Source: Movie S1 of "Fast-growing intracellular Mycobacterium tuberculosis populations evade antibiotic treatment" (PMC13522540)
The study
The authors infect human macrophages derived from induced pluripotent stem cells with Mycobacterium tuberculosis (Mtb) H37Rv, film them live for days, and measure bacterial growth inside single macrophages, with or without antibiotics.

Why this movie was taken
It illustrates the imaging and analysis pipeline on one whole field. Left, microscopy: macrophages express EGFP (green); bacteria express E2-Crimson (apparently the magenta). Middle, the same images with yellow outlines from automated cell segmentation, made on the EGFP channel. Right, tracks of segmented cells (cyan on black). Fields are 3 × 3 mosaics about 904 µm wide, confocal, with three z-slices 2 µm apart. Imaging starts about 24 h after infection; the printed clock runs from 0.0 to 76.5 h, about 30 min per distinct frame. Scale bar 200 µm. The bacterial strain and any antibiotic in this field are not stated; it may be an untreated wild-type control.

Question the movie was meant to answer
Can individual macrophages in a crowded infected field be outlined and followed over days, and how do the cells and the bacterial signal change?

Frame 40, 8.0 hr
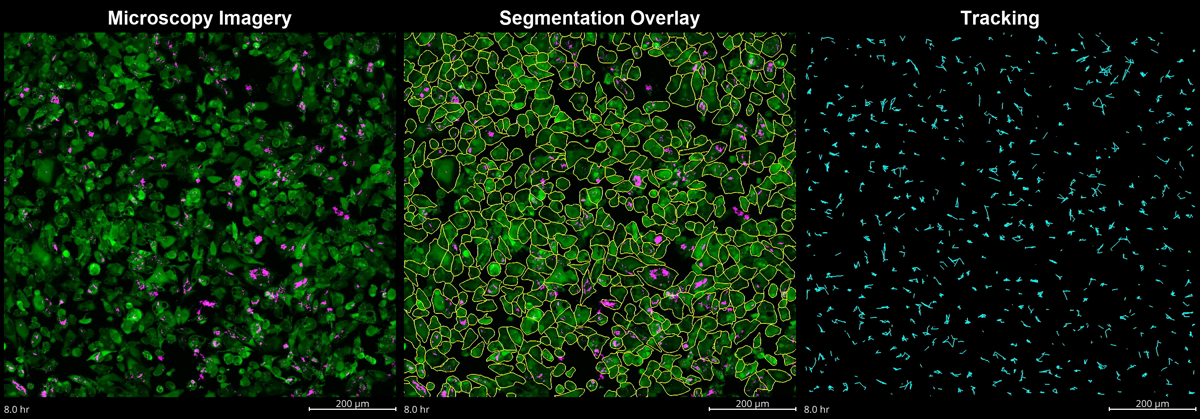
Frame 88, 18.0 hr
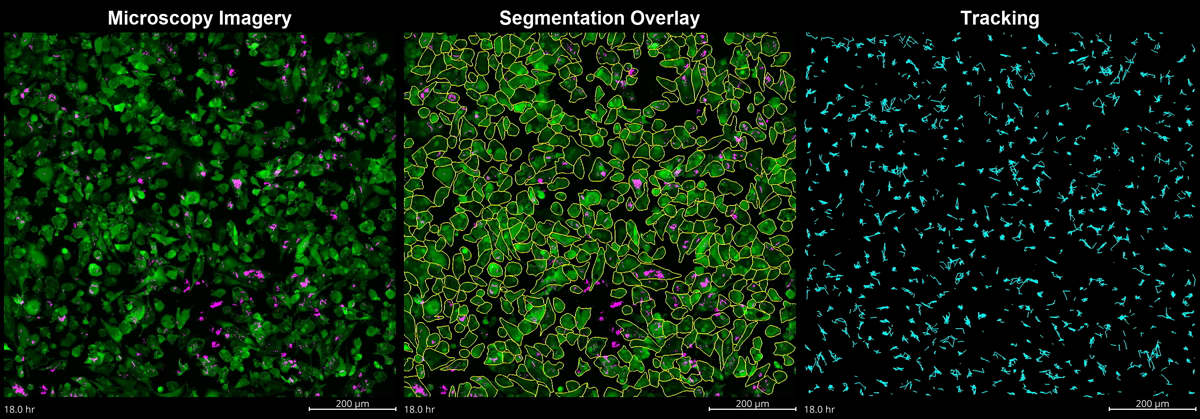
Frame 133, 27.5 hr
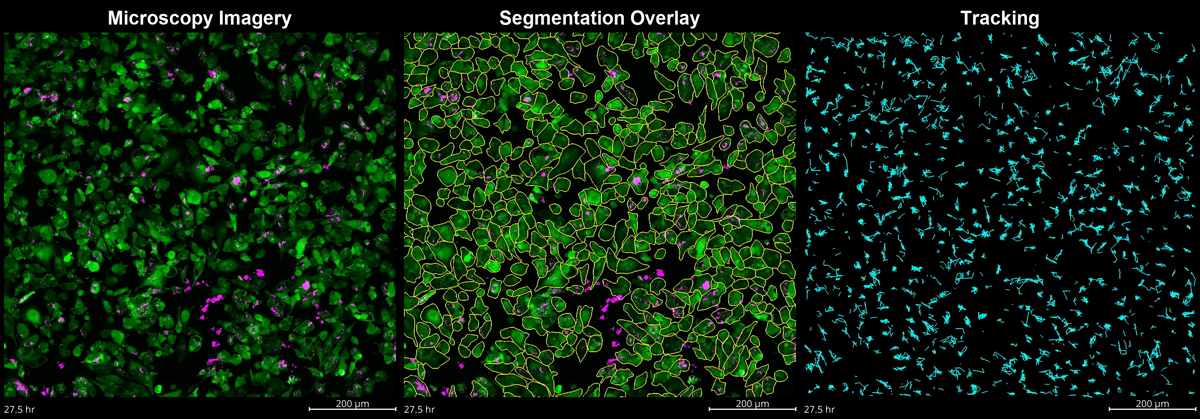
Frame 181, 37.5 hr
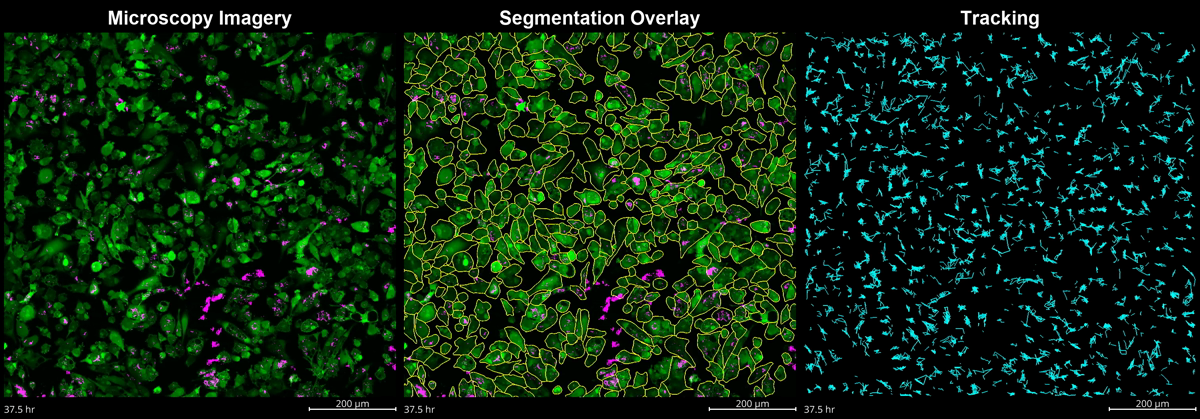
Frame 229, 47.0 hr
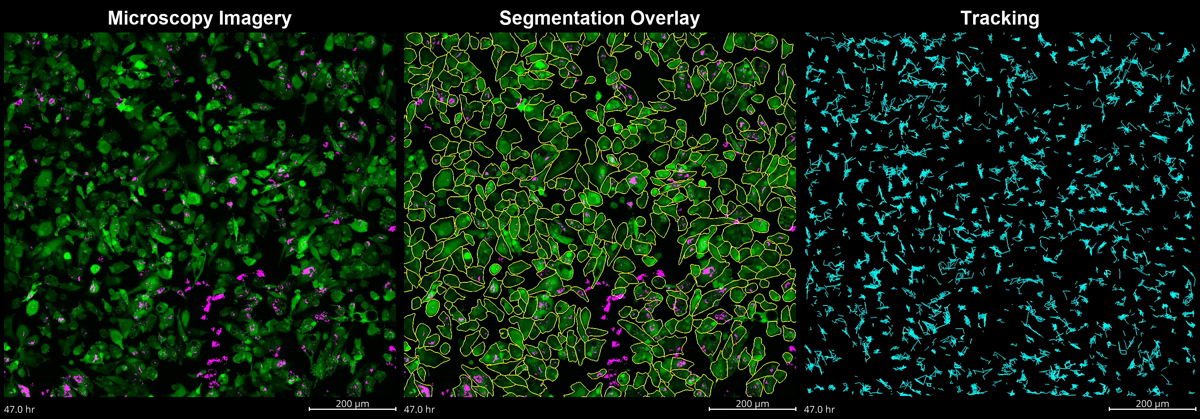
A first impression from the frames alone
Host deaths extend from an existing bare patch, like a slow spreading front. Frames and notes: hosts lose EGFP at 8.0-8.5 h and 11.0-11.5 h in the gap, at its foot by 26.5 h, then in three steps between 39.5 and 47.0 h, lengthening a column of bare bacteria. A loaded host left of the gap follows at 58.5 h. Inference: bacteria or death signals may pass from dead hosts to neighbours in series. The alternative is that these hosts were heavily loaded from the start because the inoculum was clumped there.

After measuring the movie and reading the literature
Dying infected macrophages pass bacteria to neighbours
At the foot of one bacteria-rich gap, one clean macrophage (and a less certain group below it) took up bacteria from a dying neighbour and died hours later, but across 20 death sites in the field the deaths did not advance as a front.

The evidence goes against the headline first. If macrophage deaths spread from an existing bare patch, most should occur next to bacteria already exposed. Only 3 of 20 death sites lay within 40 µm of bacteria exposed 4 h earlier, all at the foot of the column. Nor are deaths ordered by proximity to earlier ones: 66 versus 67 µm for 9 column sites, 163 versus 163 µm for all 20, p about 0.5, in a test that detects simulated spread. Eleven of the 20 sites lie elsewhere. Of 15 cells close to the exposed column at 29 h, 7 could be followed alive to at least 70 h; the rest were lost to tracking.

The deaths themselves are real. Loaded hosts lose EGFP and leave stationary bare clumps at roughly 8-14, 20, 26-28 and 40-47 h, and a separate host on the left follows at about 58.5 h.

What marks the region is load. From the first hour it holds about three times the bacterial signal of the rest, and its hosts die about 40 h earlier in the median. Cells that die are heavier than other loaded cells alive at that time, and proximity adds nothing measurable beyond that. This has limits: the effect is weaker outside the column, 4-6 of 20 sites were skipped in each run, and bacteria gained by transfer count as load, so a modest local effect remains possible.

One clear relay exists at the foot. A macrophage with no detectable bacteria from 15 to 26 h touches a packed, collapsing host, contains bacteria from 27 h, stays against the clump, and vanishes between 46 and 47 h, leaving bacteria behind. A mixed group just below fills after the same collapse and is bare by about 46 h, but its cells could not be counted singly. Transfer followed by death is seen; that the bacteria caused the death is untested, as is the type of death. The one transfer recipient shown in Movie S3 survives to 74 h.

The source paper names such transfer, ties it largely to macrophage death and draws it in Fig. S1C, without following recipients to death in what I read. The full cycle was published as serial killing in 2017, with a video of a chain, and again in 2020. What is left is a longer delay, about 20 h, in one cell. I rate this as a known process seen in an unevenly infected field.

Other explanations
1. Independent deaths of initially overloaded hosts only (about 18% as the sole cause). For: regional load, early timing, load effect, shuffle test, 17 of 20 sites over 40 µm from earlier exposed bacteria. Against: the foot recipient carried no detectable bacteria until its neighbour collapsed.

2. A true spreading front by diffusible signal or contact with exposed bacteria (about 5%). For: downward trend, p=0.06; the 4 foot sites lie 15-41 µm from earlier exposed bacteria. Against: p=0.50 with a working positive control; 7 of 15 close neighbours followed alive to at least 70 h.

3. Imaging artefact such as bleaching, focus, stitching or cells walking off (about 2% for the main events). Mean green falls only from 43 to 31 over the movie, while the foot recipient empties between sampled frames 225 and 229 with its bacteria left in place.

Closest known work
PMC5319838 (opened, passages; eLife 2017), the nearest: same - H37Rv in human macrophages, time-lapse, dead infected cells taken up, 89% of those takers die, chains in Video 7. Differs - monocyte-derived cells; median 3.2 h from uptake to death versus about 20 h in my one clean case.

PMC7210277 (opened, passages; 2020): bacteria trapped in pyroptotic cells are taken up by neighbours, which then die. Differs - inflammasome reporters, THP-1 cells among those used.

PMC5350509 (opened, passages; J Cell Biol 2017): says, as unpublished data, that cells taking up big clumps by transfer or efferocytosis die rapidly.

PMC13522540 (source, opened): transfer linked to death; recipient death not followed in what I read.

PMC8674758 (abstract only): aggregates kill phagocytes and grow in dead cells.

Left as new: only the longer interval, in one cell.

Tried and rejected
1. Whole-field detection of persistent bare magenta, checked by montage; fragments merged by eye into 20 sites.
2. Order-shuffle test for a front: negative, positive control works.
3. Risk-set comparison for load and proximity: load clear, proximity not; 4-6 of 20 sites skipped.
4. Overlap tracking of the foot recipient switched cells after 24 h, so fixed zones were used.
5. Fate of close neighbours, added on checking: 7 of 15 followed to at least 70 h; the clean relay cell was not among the 15 labels, and some tracks merged or may have switched.
6. Movies S2 and S3 as controls: single-cell crops, unsuitable.
7. Not run: a hazard fit on every cell with true tracks (the movie gives only drawn outlines), replicate fields, RD1-mutant fields or a death dye.
8. Literature search for spatial spread gave nothing closer.

